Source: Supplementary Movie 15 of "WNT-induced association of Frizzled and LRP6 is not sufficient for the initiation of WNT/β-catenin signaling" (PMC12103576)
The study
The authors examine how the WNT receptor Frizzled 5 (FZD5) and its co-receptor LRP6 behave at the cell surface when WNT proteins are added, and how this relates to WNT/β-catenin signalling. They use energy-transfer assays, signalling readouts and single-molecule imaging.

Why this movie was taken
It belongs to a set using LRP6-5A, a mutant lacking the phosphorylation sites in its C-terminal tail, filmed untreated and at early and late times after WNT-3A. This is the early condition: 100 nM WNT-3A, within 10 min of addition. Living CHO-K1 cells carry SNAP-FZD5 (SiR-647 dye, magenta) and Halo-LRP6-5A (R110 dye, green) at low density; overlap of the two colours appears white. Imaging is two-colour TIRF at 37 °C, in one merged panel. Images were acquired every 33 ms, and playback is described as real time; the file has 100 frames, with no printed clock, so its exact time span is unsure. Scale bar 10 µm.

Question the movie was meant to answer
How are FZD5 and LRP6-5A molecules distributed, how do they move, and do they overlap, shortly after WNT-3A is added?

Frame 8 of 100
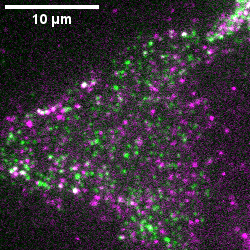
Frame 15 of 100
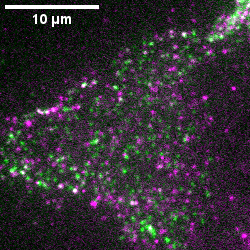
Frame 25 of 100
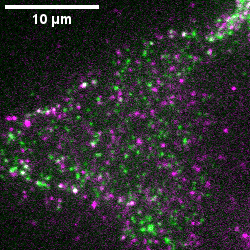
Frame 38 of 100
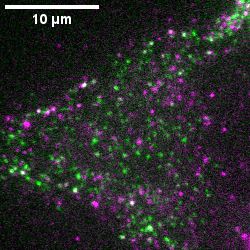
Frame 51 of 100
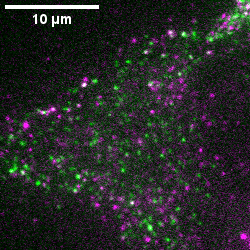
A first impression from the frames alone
A bright FZD5 particle without visible LRP6-5A travels steadily about 1 µm while neighbouring sites stay put. Seen: the particle is nearly still at first, then moves mostly one way along a gently curved path toward the left tip, without clear reversals, slowing near the end. The margin chain and lower-left LRP6-5A sites hold position, so stage drift is unlikely. It stays bright and compact while most FZD5 signal fades, so it probably holds many copies. Inference: a multi-FZD5 carrier or endosome on a track, or a surface cluster carried by cortical flow. The apparent lack of LRP6-5A would make it a pool of FZD5 sorted away from its co-receptor, which the pairing model does not predict.

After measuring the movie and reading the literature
One bright receptor particle glides one micrometre
In one living cell a single bright particle, shown in the FZD5 colour, glides steadily for about one micrometre while its surroundings stay put, most simply because it is a labelled vesicle being carried inside the cell, but the authors' own tracking movie of the same cell has the two receptor colours exchanged, so which receptor it carries is not certain.

First, what is missing: no compartment marker, surface-only dye, drug or raw channel is available, so the cause of the movement and the identity of the particle are untested. What follows concerns one particle in one cell.

A receptor diffusing in the membrane wanders; a vesicle pulled by a motor does not. This particle behaves like the second. It travels about 1.0 um on a 1.1 um path, with an MSD exponent of 1.98 at longer lags and speeds rising from 0.14 to 0.52 and falling to 0.24 um/s. The surrounding patch, particle masked, moved 0.25 px or less, while a test shift as large as the journey was recovered. The motion is real and local.

The reading is less secure. In Movie 15 there is no green signal under the particle. It does not fade while the cell loses about half its magenta, but the display is clipped and two objects outside the main cell in Movie 17 do not fade either, so many copies is not shown. Permeable SNAP dye labels internal pools and gives background, and about 45 minutes pass between labelling and the end of washing. A labelled vesicle carried along cytoskeleton is the simplest account, about 70%; dye in a carrier or debris is the main rival. Such an object lies outside a surface-pairing model and does not contradict it.

In 0 of 4 other raw movies did a printed magenta track match, though the screen printed only the longest and brightest. No dependence on WNT or on the mutant can be claimed.

The paper describes only confined and Brownian motion (Supplementary Fig. 10). Its Movie 16 tracks this very particle, but in green in 34 of 34 frames tested. Registration shows why: Movie 16 green matches Movie 15 magenta (65 SD) and the reverse (72 SD), while the labelled pairing is at the level of an unrelated cell. The colours of the two files are exchanged. Off-cell spots and haze suggest Movie 15 is right, but spot widths do not settle it. If Movie 15 is the wrong one, the particle is LRP6-5A-only. Whether the paper's numbers are affected cannot be judged from a display file.

Wnt-induced FZD5 endocytosis is published. What remains is one clean but ordinary transport event, and a labelling mismatch the authors could check.

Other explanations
1. Free or aggregated dye in a lysosome, or debris taken up: about 15%. For: two magenta-only objects outside the main cell in Movie 17 also do not fade (fitted volume 3341 to 3341; 3692 to 5543); BG-SiR gives background in untransfected cells. Against: of those two, one stays put and the other moved 0.35 um.
2. Surface receptor cluster carried by cortical or edge flow: about 10%. For: it runs just inside the cell edge. Against: the patch does not flow, and 0.36 um/s is fast for retrograde actin flow (established knowledge).
3. Chance diffusion: under 3%.
4. Drift or repeated frames: excluded.
5. Wrong receptor identity. The colours of Movies 15 and 16 are exchanged (shown); which file is wrong is not settled. For Movie 15 being right: off-cell spots and haze are magenta in the raw movies and appear in the labelled FZD5 panel of Fig 4A. Neutral or against: the longer-wavelength SiR channel should give wider spots, but in Movie 15 the two are equal (1.240 and 1.237 px), and in Movie 17 magenta is narrower (1.20 against 1.26); Movies 13, 3 and 11 fit. If Movie 15 is wrong, the particle is LRP6-5A-only (about 25%).

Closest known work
Nearest opened: PMC12513720 (part read): Wnt3a/5a induces FZD5/8 endocytosis and degradation needing ZNRF3/RNF43. Same receptor and Wnt3a; it uses flow cytometry and blots after 1-4 h in HEK293A and other lines, with no single-carrier motion in the part read. What is left as new is only one moving particle of uncertain identity, filmed within 10 min of WNT-3A.
PMC8163392 (opened): permeable BG-SiR labels intracellular SNAP-receptor and gives background in untransfected cells; no FZD.
PMC9307273 (opened): TIRF tracking of CCR5, under 0.5% directed trajectories; same rarity, other receptor.
PMC4872679 (not opened, abstract): directed transport of SNAP-Crb3 vesicles by single-particle tracking; same movement, other cargo.
PMC11231576 (not opened, abstract): RNF43 down-regulates FZD1/5/7 by endocytosis.
I found no paper showing this exact live event in the searches made.

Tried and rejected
Drift and repeated frames (rejected with a positive control). Random walk (rejected). Hidden green partner under the particle (none seen). Copy number from bleaching (not possible: clipped display, and objects outside the main cell also do not fade). First registration of Movie 16 gave no output; the lighter one worked, and the separate-channel test showed the colour exchange. Spot width as a judge of which movie is right: inconclusive. The screen in a check printed only the four longest and five brightest magenta tracks per movie, so shorter directed tracks could be missed. Some green tracks had long net motion (e.g. Movie 15 (44,184) to (37,183), straightness 1.00, exponent 1.2; Movie 3 (153,195) to (165,193), 1.23 um, 0.82, 1.62); not checked individually, and they may be switches between spots or real movers. Only five other movies could be opened, so whether the colour exchange affects other raw/tracking pairs was not tested.

